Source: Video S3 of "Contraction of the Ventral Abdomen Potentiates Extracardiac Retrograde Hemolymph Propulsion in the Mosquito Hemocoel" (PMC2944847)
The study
The authors restrain live 4-day-old adult female Anopheles gambiae without anaesthetic during filming (after brief cold anaesthesia for mounting) and film the heart, movements of the abdominal wall, and the flow of hemolymph (insect blood) in the open body cavity outside the heart. It was already known that the mosquito heart, a tube under the back, alternates between pumping towards the head and towards the rear.

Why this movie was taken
It shows flow in the ventral abdomen, in periods that differ in heart pumping direction and in whether the abdominal wall is contracting. The mosquito is pinned ventral side up and seen from below under a fluorescence stereo microscope. Bright dots are 2 µm red fluorescent microspheres injected into the thorax, which travel with the hemolymph; some are taken up by hemocytes and stop circulating. Single grey-scale view, untreated animal; anterior is left, posterior right, lateral at top and bottom. It opens with a title card and is labelled real time; ventral videos were captured at about 27 frames per second. Scale bar 0.2 mm.

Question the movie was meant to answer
In which direction, how fast and how steadily do the beads move in the ventral abdomen, and does this differ between periods?

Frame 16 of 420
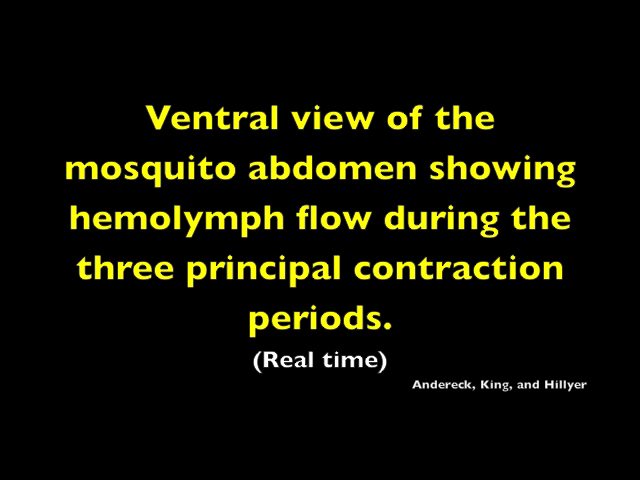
A mosquito's hemolymph leaves its one main vessel and bathes the organs directly in the hemocoel, the open body cavity. The heart, a muscular tube along the dorsal midline of the abdomen, takes hemolymph in through valved openings (ostia) and drives it by waves of contraction, alternately toward the head and toward the rear. Because the cavity is essentially closed, fluid the heart moves one way must be balanced by return flow outside it, and the ventral abdomen, beneath the gut and around the nerve cord, is a likely return path. The abdominal wall is a possible second pump: its muscles could squeeze the cavity and shift hemolymph directly.

Free microspheres will report the direction, speed and steadiness of this extracardiac flow, while beads held by attached hemocytes should stay fixed to tissue and reveal movement of the body itself. If the heart alone sets the flow, ventral beads should run opposite to its pumping; if the wall contributes, they should surge in time with its contractions.

The animal's state cannot yet be judged: this frame is only the title card, which announces three principal contraction periods in real time, with no abdomen or beads visible.

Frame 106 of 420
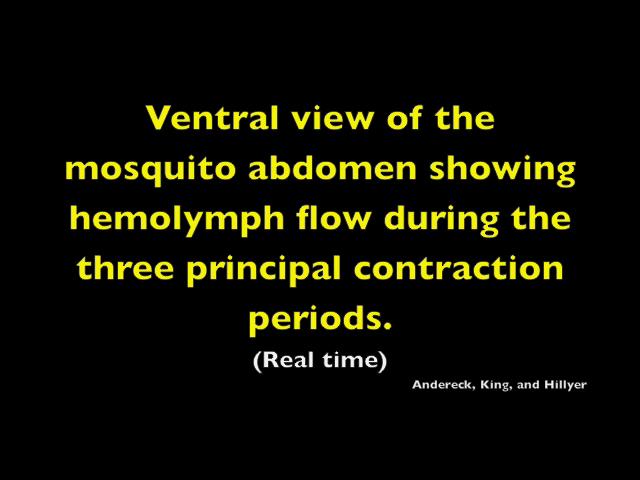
The mosquito's circulation is still unobserved: the title card stays up across this whole interval, so neither hemolymph flow, heart direction nor abdominal wall movement can be read, and nothing here supports or weakens the two pumping ideas set out earlier. The slight dimming of the lettering is probably the start of a fade to the footage and carries no biology.

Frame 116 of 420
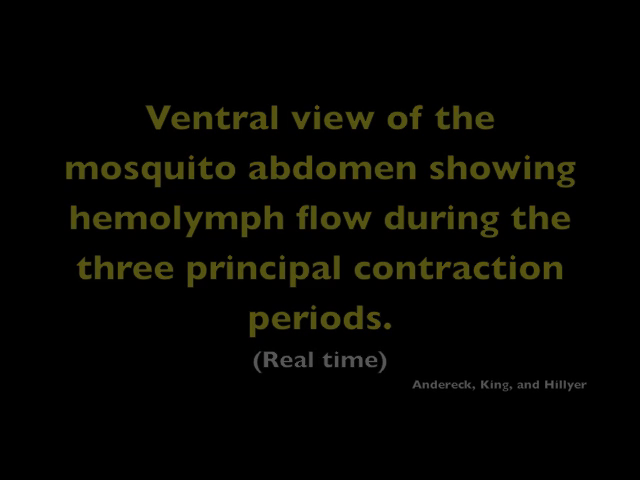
The mosquito's hemolymph still cannot be seen: the title card simply fades toward black over this interval, confirming the earlier guess of a fade, and no abdomen, beads or wall movement has appeared. The fade says nothing about the heart or the circulation, so the two possible drivers, heart-driven return flow and squeezing by the abdominal wall, remain equally untested.

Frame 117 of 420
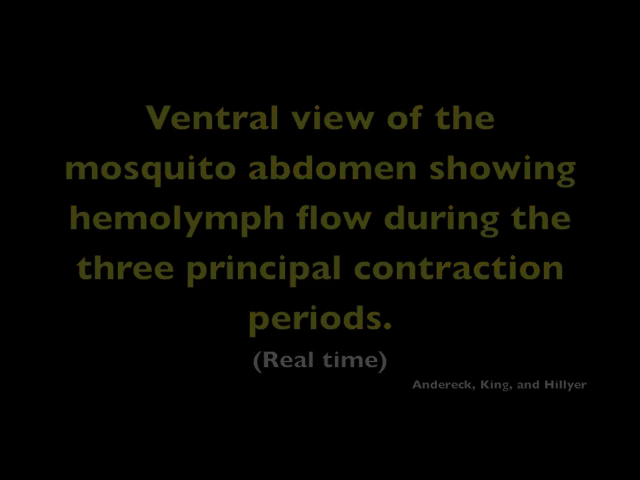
The mosquito's hemolymph remains out of view: the title card only dims one step further over this single frame, with no abdomen, beads or wall movement yet on screen. The circulation's direction, speed and steadiness therefore cannot be judged, and neither heart-driven return flow nor squeezing by the abdominal wall gains or loses support.

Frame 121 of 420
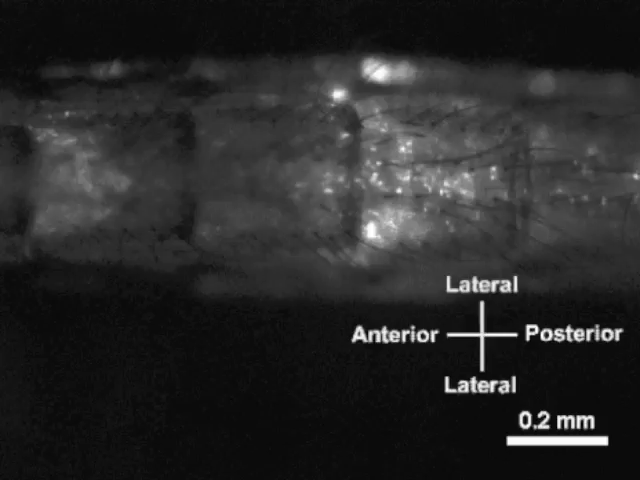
The mosquito's circulation has already carried microspheres from the thorax, where they were injected, deep into the abdomen. Beads now lie in several successive segments, so the ventral hemocoel is connected with the thorax and open along its length. They are densest near the midline of one segment and thin into a sparser row behind it, which fits a ventral channel beneath the gut and around the nerve cord.

The dark cross-bands, about 0.3 mm apart, are probably the segment borders, where plates of cuticle overlap and flexible membrane lets the wall shorten or bend. They give a reference for any wall contraction.

The large bright patches at the flank and just behind one border are probably many beads held together, perhaps inside hemocytes attached to tissue, while the small dots may be free or captured. This first view of the animal cannot separate them, and flow direction, speed and the current contraction period remain unknown.

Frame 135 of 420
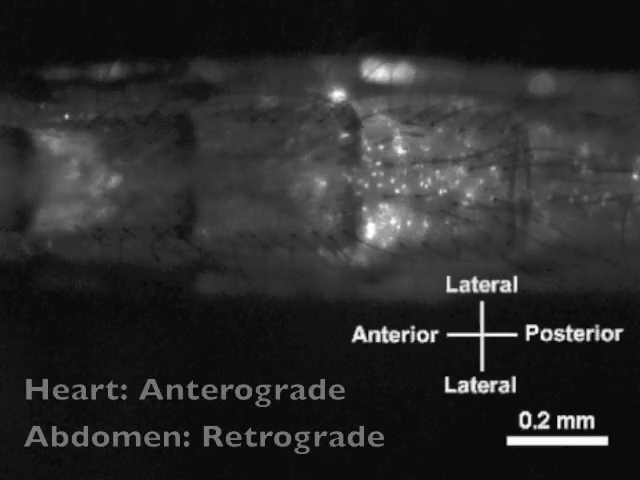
The hemolymph is moving beneath the ventral wall, and mostly toward the tail. Over this half second about three in four of the small beads that shift can be followed tailward, at roughly 45 µm/s, while many others stay put. The bright flank and border patches also hold their places, as expected for beads held by attached hemocytes. Several dots in the sparser row behind do not move either, which makes that row weaker evidence for a ventral channel than I suggested earlier.

A caption now describes this period as heart anterograde and abdomen retrograde, the latter most likely meaning wall contractions travelling rearward. With the heart pumping headward along the back, tailward ventral flow is what a closed circuit needs, and contractions of the wall could add to it.

The frames do not yet separate the two pumps, because the segment borders barely shift and no squeeze is evident until the end. Further forward, beads sharpen and then blur into haze, perhaps because the wall or underlying tissue is starting to move in depth.

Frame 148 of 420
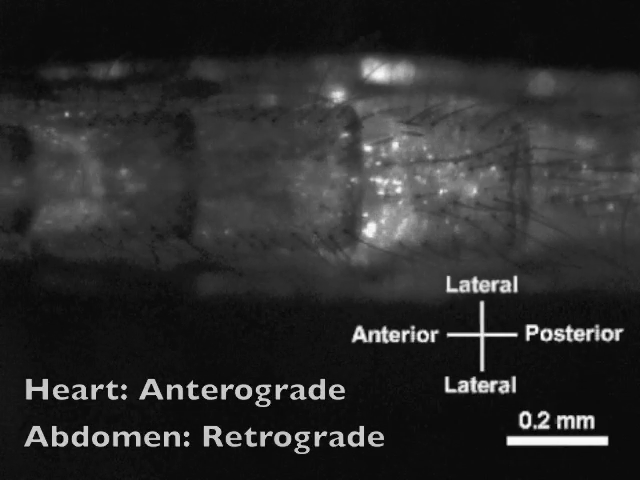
The abdominal wall gives a brief squeeze and ventral hemolymph surges toward the tail. The segment borders and the bristles on the bead-rich segment are displaced sideways by 2 to 3 µm and return within about half a second, assuming the capture rate holds. The border at the front moves slightly before the bristles behind it, as a contraction running rearward would. During the squeeze microspheres in the anterior half of the bead-rich segment blur and streak along the body near the midline. Two segments forward the beads that can still be followed run tailward at about 170 µm/s.

A bright cluster fixed toward the flank, just ahead of the bead-rich segment's front border, dims during the squeeze and recovers afterward, while the larger flank patch barely changes. Local wall or tissue therefore shifted in depth as the fluid moved, so the wall contributes to this pulse, although the timing match rests on one cycle.

A different bead group then comes into focus just behind the front border, as upstream fluid replaces what was there. I earlier took many beads here to be free; several in the posterior half keep their places throughout, so they are probably held by hemocytes.

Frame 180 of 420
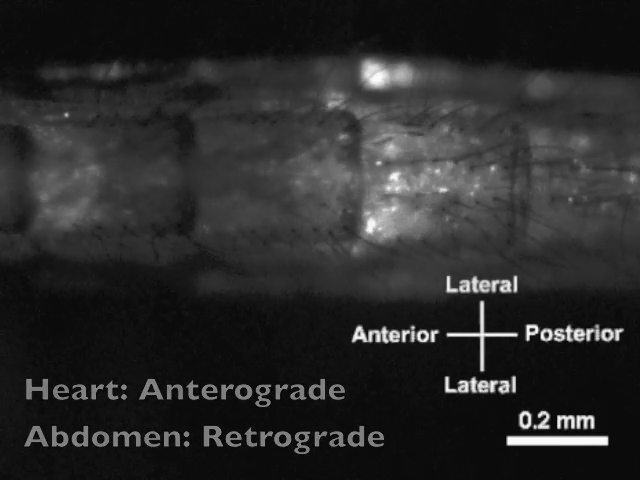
Ventral hemolymph does not run on evenly after the squeeze. Beads in the bead-rich segment first slip back headward by some 20 µm, as if the fluid rebounds when the wall relaxes. A smaller tailward pulse follows about a third of a second later, and then the wall squeezes again near the end of this roughly 1.2 s interval, about 1.4 s after the first squeeze. Through all this the net drift is tailward: about four in five of the beads that move go that way.

In the second squeeze the borders and bristles again shift sideways by 2 to 3 µm, and the cluster on the flank side of the front border dims abruptly while the large flank patch stays bright. Beads two segments forward lose focus first, those just ahead of the border next, and those in the bead-rich segment last, about 0.2 s after the first. The order recurs in the wall itself, where the forward border moves slightly before the bristles farther back. Both fit a contraction travelling rearward and pushing fluid ahead of it.

The smaller pulse between squeezes shows no such wall movement and could come from the heartbeat, which keeps pumping headward here; one pulse does not settle this.

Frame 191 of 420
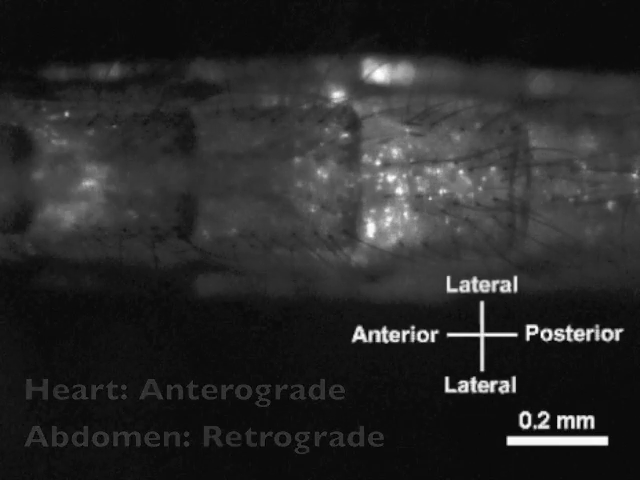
The wall relaxes after its second squeeze, and the ventral hemolymph comes to rest from one place to the next, not everywhere at once. Near the midline of the bead-rich segment, microspheres draw out into short streaks along the body axis at first, showing fast lengthwise movement. Within about 0.2 s they give way to sharp dots that mostly hold position.

Two segments forward the fluid keeps running. A compact bead cluster there slides steadily toward the tail for about 0.4 s, with beads around it moving about 250 µm/s. This gives the flow its direction: tailward, opposite to the captioned headward pumping of the heart and the same way the wall contraction is said to travel.

As the surge ends, the fixed cluster on the flank side of the front border brightens again and beads just ahead of that border sharpen. This repeats the earlier recovery and is what a wall relaxing back into focus would produce. Some newly sharp beads may be captured ones returning to focus, while others may be free beads pausing, so stillness between surges alone does not show hemocyte attachment.

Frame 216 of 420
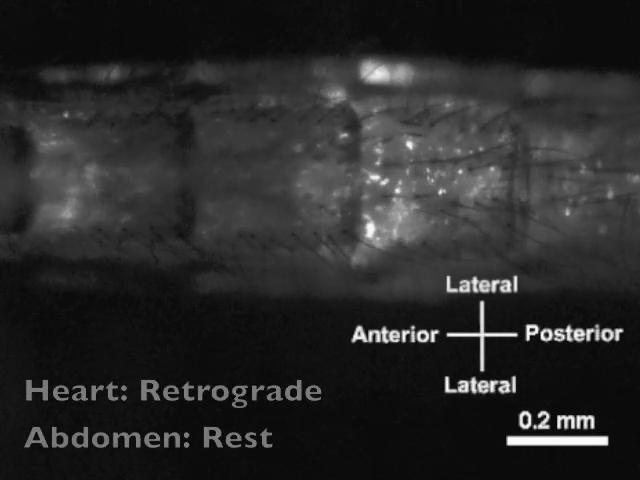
The mosquito's ventral circulation reverses. By the caption the heart now pumps rearward and the abdominal wall is at rest. The hemolymph beneath the wall is nearly still for the first third of a second, then turns headward. With the wall idle, this is the balancing flow expected outside a heart that is carrying fluid toward the tail.

The reversal appears at nearly the same moment well apart along the body. Two segments forward, beads that had been running tailward move headward at about 110 µm/s. In the segment behind the bead-rich one, a large bead travels about 100 µm headward in half a second. Beads in the bead-rich segment stay mostly sharp and move least, partly because many there are fixed.

The fixed cluster on the flank side of the front border dims through the interval and does not recover, although no squeeze occurs. Its dimming alone is therefore not a sign of contraction; the wall or the tissue under it may be settling into a different resting position as the active period ends.

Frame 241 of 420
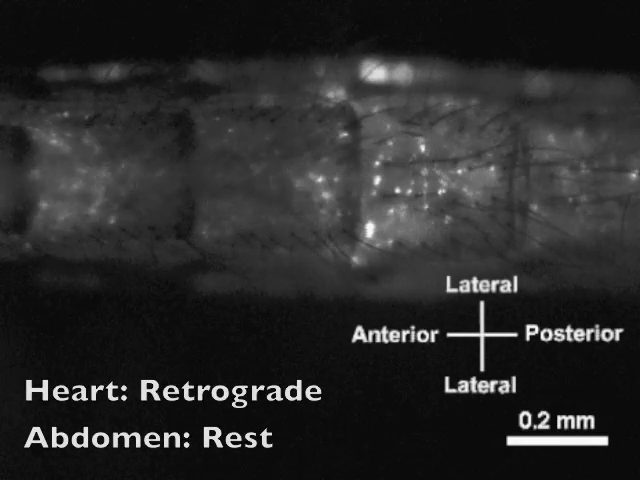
With the wall captioned at rest and the heart pumping rearward, ventral hemolymph keeps flowing headward over this roughly 0.9 s. One bead in the bead-rich segment can be followed to its front border, across it and into the segment ahead, at about 80 µm/s, so the flow passes freely between segments. About two thirds of the beads that move go headward.

The flow is not smooth. It advances in small steps about 0.45 s apart, with a pause or slight rebound between them, while the segment borders and bristles hold still. That spacing is about 2.2 per second, close to the heart rate of around 1.9 per second reported for this mosquito [PMC3713048], so each step is probably one heartbeat.

The bead group that sharpens just ahead of the border is partly made of beads arriving from behind it, and the haze they leave in the bead-rich segment thins. One larger bead toward the flank creeps about 25 µm tailward, against the stream and without the steps; it is probably carried on slowly shifting gut or other tissue. The cluster just behind the border stays bright and in place.

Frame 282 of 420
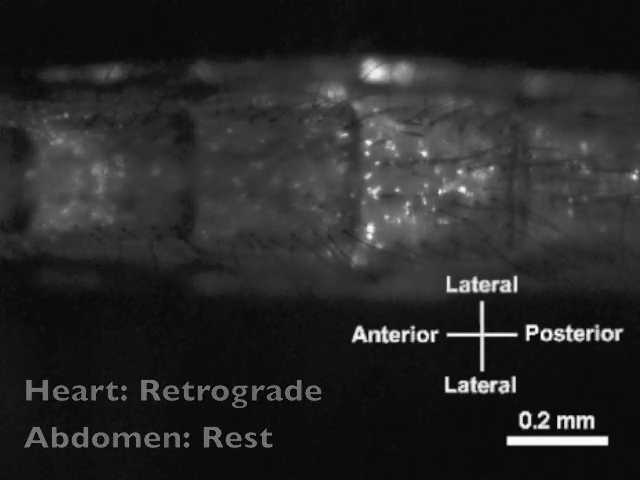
The heart goes on pumping rearward with the wall at rest, and ventral hemolymph drifts headward for about 1.5 s in small, regular steps. More than four in five of the beads that move go headward, at tens of micrometres per second. The steps keep the spacing of about 0.45 s seen before, so the heart alone can probably drive this flow, beat by beat. No fast surge occurs, which strengthens the case that wall contraction powered the earlier ones.

The compact bead group just ahead of the front border disperses headward, leaving faint beads scattered farther forward in its segment. Behind the border, beads work their way toward it, and others farther back in the bead-rich segment also move up. Microspheres remain dots, not streaks, and the segment borders hold still.

A few beads beside the border and farther tailward keep their places and are probably held by hemocytes, as is the cluster just behind the border, which stays bright throughout. The caption is fading, so this period may be ending, but no wall contraction has begun.

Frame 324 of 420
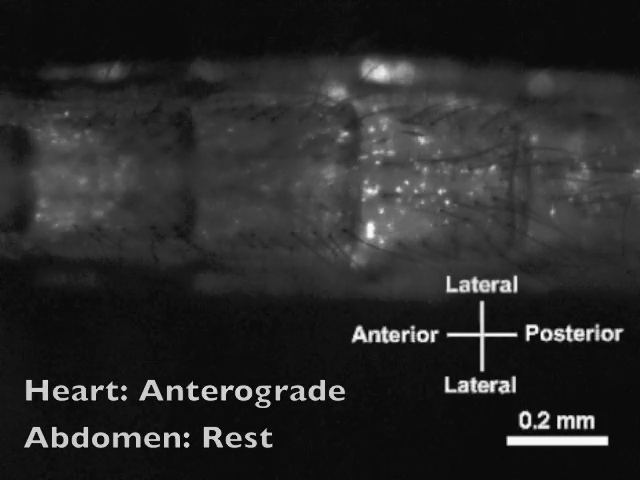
The mosquito's heart switches back to pumping headward, by the caption, while the abdominal wall stays at rest, and the ventral hemolymph reverses with it. For the first half of this roughly 1.5 s nearly every bead that moves goes headward. Close to the time the new caption appears the drift stops, and within about a third of a second nearly all moving beads run tailward, in at least three neighbouring segments. The wall is not contracting, so this turn must come from the heart: ventral flow runs opposite to whichever way the heart pumps.

The tailward drift is gentle, about 60 to 80 µm/s ahead of the bead-rich segment and slower within it, and it comes in small steps about 0.45 s apart, as the headward drift did. It has none of the streaking or haze seen with wall squeezes. Headward pumping alone therefore does not cause the fast surges, though this period has only begun.

A bright bead group in the rear half of the bead-rich segment first moves headward and thins into scattered dots, so at least some beads there are free. The segment borders and the cluster just behind the front border hold still.

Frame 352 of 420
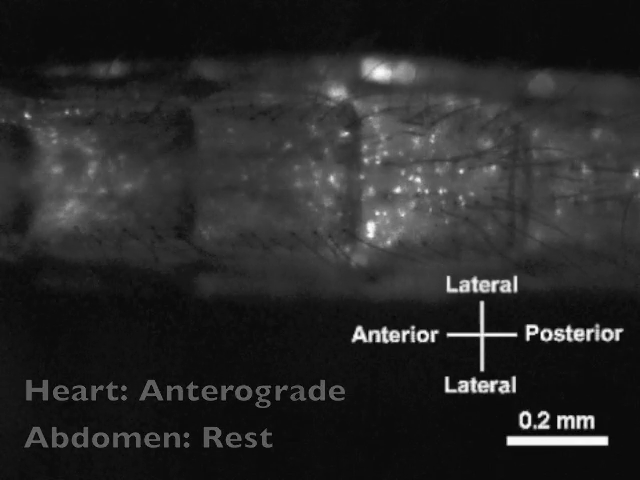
With the heart captioned as pumping headward and the abdominal wall at rest, ventral hemolymph keeps flowing tailward for about another second, with no surge. Roughly four in five of the beads that move go tailward. Ahead of the bead-rich segment the average is about 75 µm/s, in two or three steps about 0.45 s apart, probably one per heartbeat. The segment borders hold still. This extends the evidence that headward pumping by itself yields a gentle return flow and not the fast pulses seen when the wall was contracting.

Just ahead of the front border, the faint haze noted earlier resolves into a denser group of beads. This group thinned while the heart pumped rearward and now rebuilds as fluid arrives from farther forward. Two segments forward, diffuse beads gather into clumps that slide tailward across their segment.

The fixed cluster on the flank side of the front border, dim since the wall came to rest, slowly brightens. The wall or tissue there is probably shifting back toward its earlier position, although no contraction is visible yet.

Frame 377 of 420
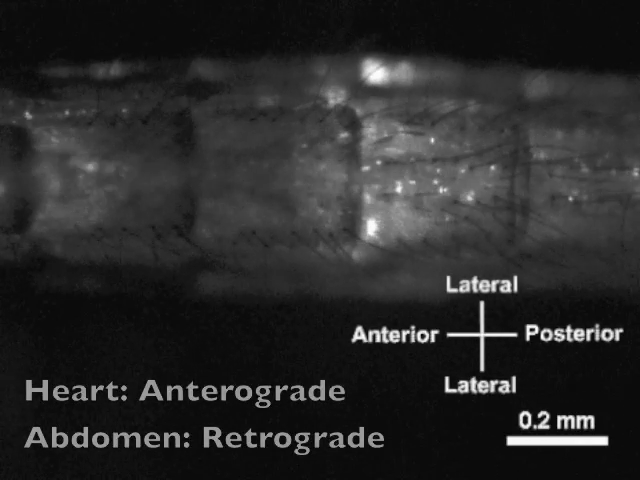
The mosquito's abdominal wall contracts again while the heart keeps pumping headward, and the gentle ventral flow turns into a surge. Until about two thirds of a second into the interval the beads drift tailward in small steps as before. Then the borders and the bristles on the bead-rich segment shift sideways by 2 to 4 µm, and discrete microspheres give way within about 0.3 s to haze and long streaks, leaving a sparse set of sharp dots that are probably held by hemocytes.

The streaks run along the body and reach about 60 µm. If each image gathers light for no longer than 1/27 s, those beads move at 1.5 mm/s or more, some twenty times the resting drift. Slower beads two segments forward can be followed tailward, so the surge goes the same way.

Beads farther forward, including those just ahead of the front border, lose sharpness about 0.15 s before the bead-rich segment does, and the forward border moves before the bristles behind it, so the squeeze travels tailward. Just before it arrives, the beads ahead of the border swing briefly headward. The fixed cluster on the flank side of the border dims with the squeeze, as it did in the first two.

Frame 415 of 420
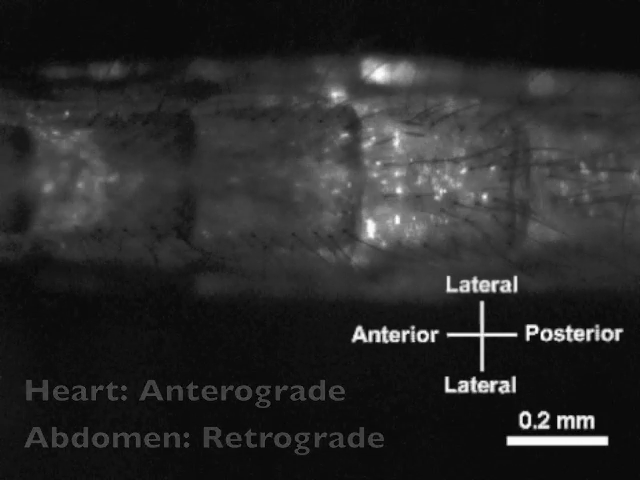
The mosquito's ventral hemolymph completes one surge and goes through another, so captioned wall contraction has again brought back pulsatile flow. As the first squeeze relaxes, haze in the bead-rich segment clears to sharp microspheres, and beads there and just ahead of the border slip back headward by some 20 µm. The pulses are therefore partly undone between squeezes. A smaller tailward push and another slight backslip follow.

The wall then squeezes once more, about 1.3 s after the last time. The forward border shifts sideways by about 4 µm and the bristles behind it peak about 0.1 s later. Beads two segments forward blur first; about a quarter second later the front half of the bead-rich segment smears and the cluster on the flank side of its border dims. Bright beads two segments forward slide tailward together, and by the end the bead-rich segment is sharp again with a changed pattern, so fluid moved and not just the focus.

The forward-first order has now recurred in both beads and wall, which fits squeezes travelling tailward and pushing hemolymph with them. Since headward heart pumping with a resting wall gave only gentle tailward drift, the wall is the likely source of the fast pulses, adding to a slower return flow set by the heart.

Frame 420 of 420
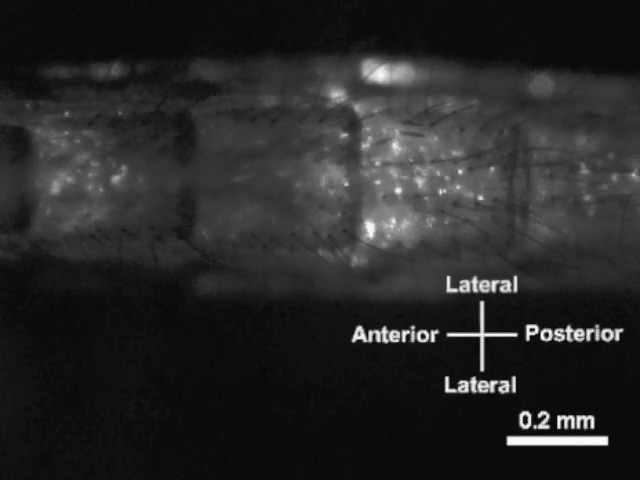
The mosquito's ventral hemolymph is settling after the latest surge, as expected of a pump that pushes in pulses and pauses between them. Over about 0.2 s, microspheres two segments forward go from haze to discrete dots while still creeping tailward. Those in the bead-rich segment are already sharp and slip slightly headward, the same small rebound that followed earlier squeezes, and several near the midline do not move at all. The segment borders are back at rest, so no new squeeze has begun.

The forward beads clear only now, after the bead-rich segment. Recovery of focus therefore does not run forward-first as the blurring did, and the evidence for a tailward wave rests on the onset of each squeeze.

The caption fades as the film ends. Overall, ventral flow ran opposite to the heart, headward during rearward pumping and tailward during headward pumping, at tens of micrometres per second with the wall at rest. Wall squeezes added brief, much faster tailward pulses, so the wall is probably the stronger ventral pump while it is active.

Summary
The mosquito's hemolymph bathes its organs in an open cavity. The heart moves it along the back, and along the belly it returns the other way, with the contracting abdominal wall adding fast pulses. Times assume 27 frames per second; every third frame of the file repeats the one before, so at 30 frames per second times would shrink by a tenth and speeds rise by as much.

Title cards fill the first 4.4 s. By 4.5 s, microspheres from the thorax lie in several abdominal segments. Until about 7 s, with the heart captioned headward and the wall contracting rearward, beads go mainly tailward. Squeezes at about 5.2 and 6.6 s displace the segment borders and bristles by 2 to 3 µm and blur or streak the beads. At about 7.4 s, with the heart captioned rearward and the wall at rest, the flow reverses and runs headward in small steps until about 11.3 s. When the heart turns headward again with the wall still at rest, it reverses to a gentle tailward flow. Wall squeezes return at about 13.8 and 15.1 s, and the film ends at 15.6 s as beads settle.

Bright patches at the flank and beside one segment border keep their places throughout and are probably beads held by hemocytes.

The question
Direction: ventral hemolymph runs opposite to the heart. During rearward pumping with the wall at rest (frames 201–303), moving beads go headward about four times as often as tailward, and one is seen crossing a segment border headward. During headward pumping with the wall at rest (306–360), about six in seven go tailward. With the wall contracting (121–195 and 366–420) net flow is tailward, with partial headward rebounds after squeezes.

Speed: ahead of the bead-rich segment, net drift at rest is about 55 to 80 µm/s either way, slower where many beads are fixed. In the first contracting period it averages about 70 to 115 µm/s there, with stretches near 250. Streaks about 60 µm long in a later squeeze imply 1.5 mm/s or more if each exposure lasts no longer than 1/27 s. Beads this fast cannot be followed singly, so averages for contracting periods are too low, and the second such period does not average faster than rest.

Steadiness: flow pulses in every period. At rest the pulses are small and come about every 0.45 s, near the heart rate reported for this species [PMC3713048]. With the wall contracting, strong surges come about every 1.3 to 1.4 s. Headward pumping occurs with and without surges, so the wall, not heart direction, explains them.

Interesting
1. Resting flow advances in steps at about the heart rate, and wall squeezes come about three steps apart. The two pumps may share nervous timing. Confidence is moderate that the heart paces the steps, but low for the coupling, from two squeeze intervals. Long simultaneous dorsal and ventral recordings, then cutting the ventral nerve cord, would test this.

2. Each squeeze blurs forward beads first, and the forward border moves before or with the bristles about 0.6 mm behind it, usually by about 0.1 s, so the contraction travels tailward at several millimetres per second. In a side view of another animal from the same study, the ventral wall also beats in bouts with the forward part leading. Confidence is moderate, since the shifts are only a few micrometres. Beads then slip back about 20 µm, perhaps because nothing closes behind the pulse. High-speed side views of wall and beads together would test both ideas.

3. The fixed cluster on the flank side of one border is bright between squeezes, dims as the wall comes to rest, stays dim, and brightens again shortly before contraction resumes. The wall may hold a different posture while it is active, even between squeezes. Confidence is low, because gut movement could also shift it in depth. Measuring abdominal height in side view across rest and active periods would test this.

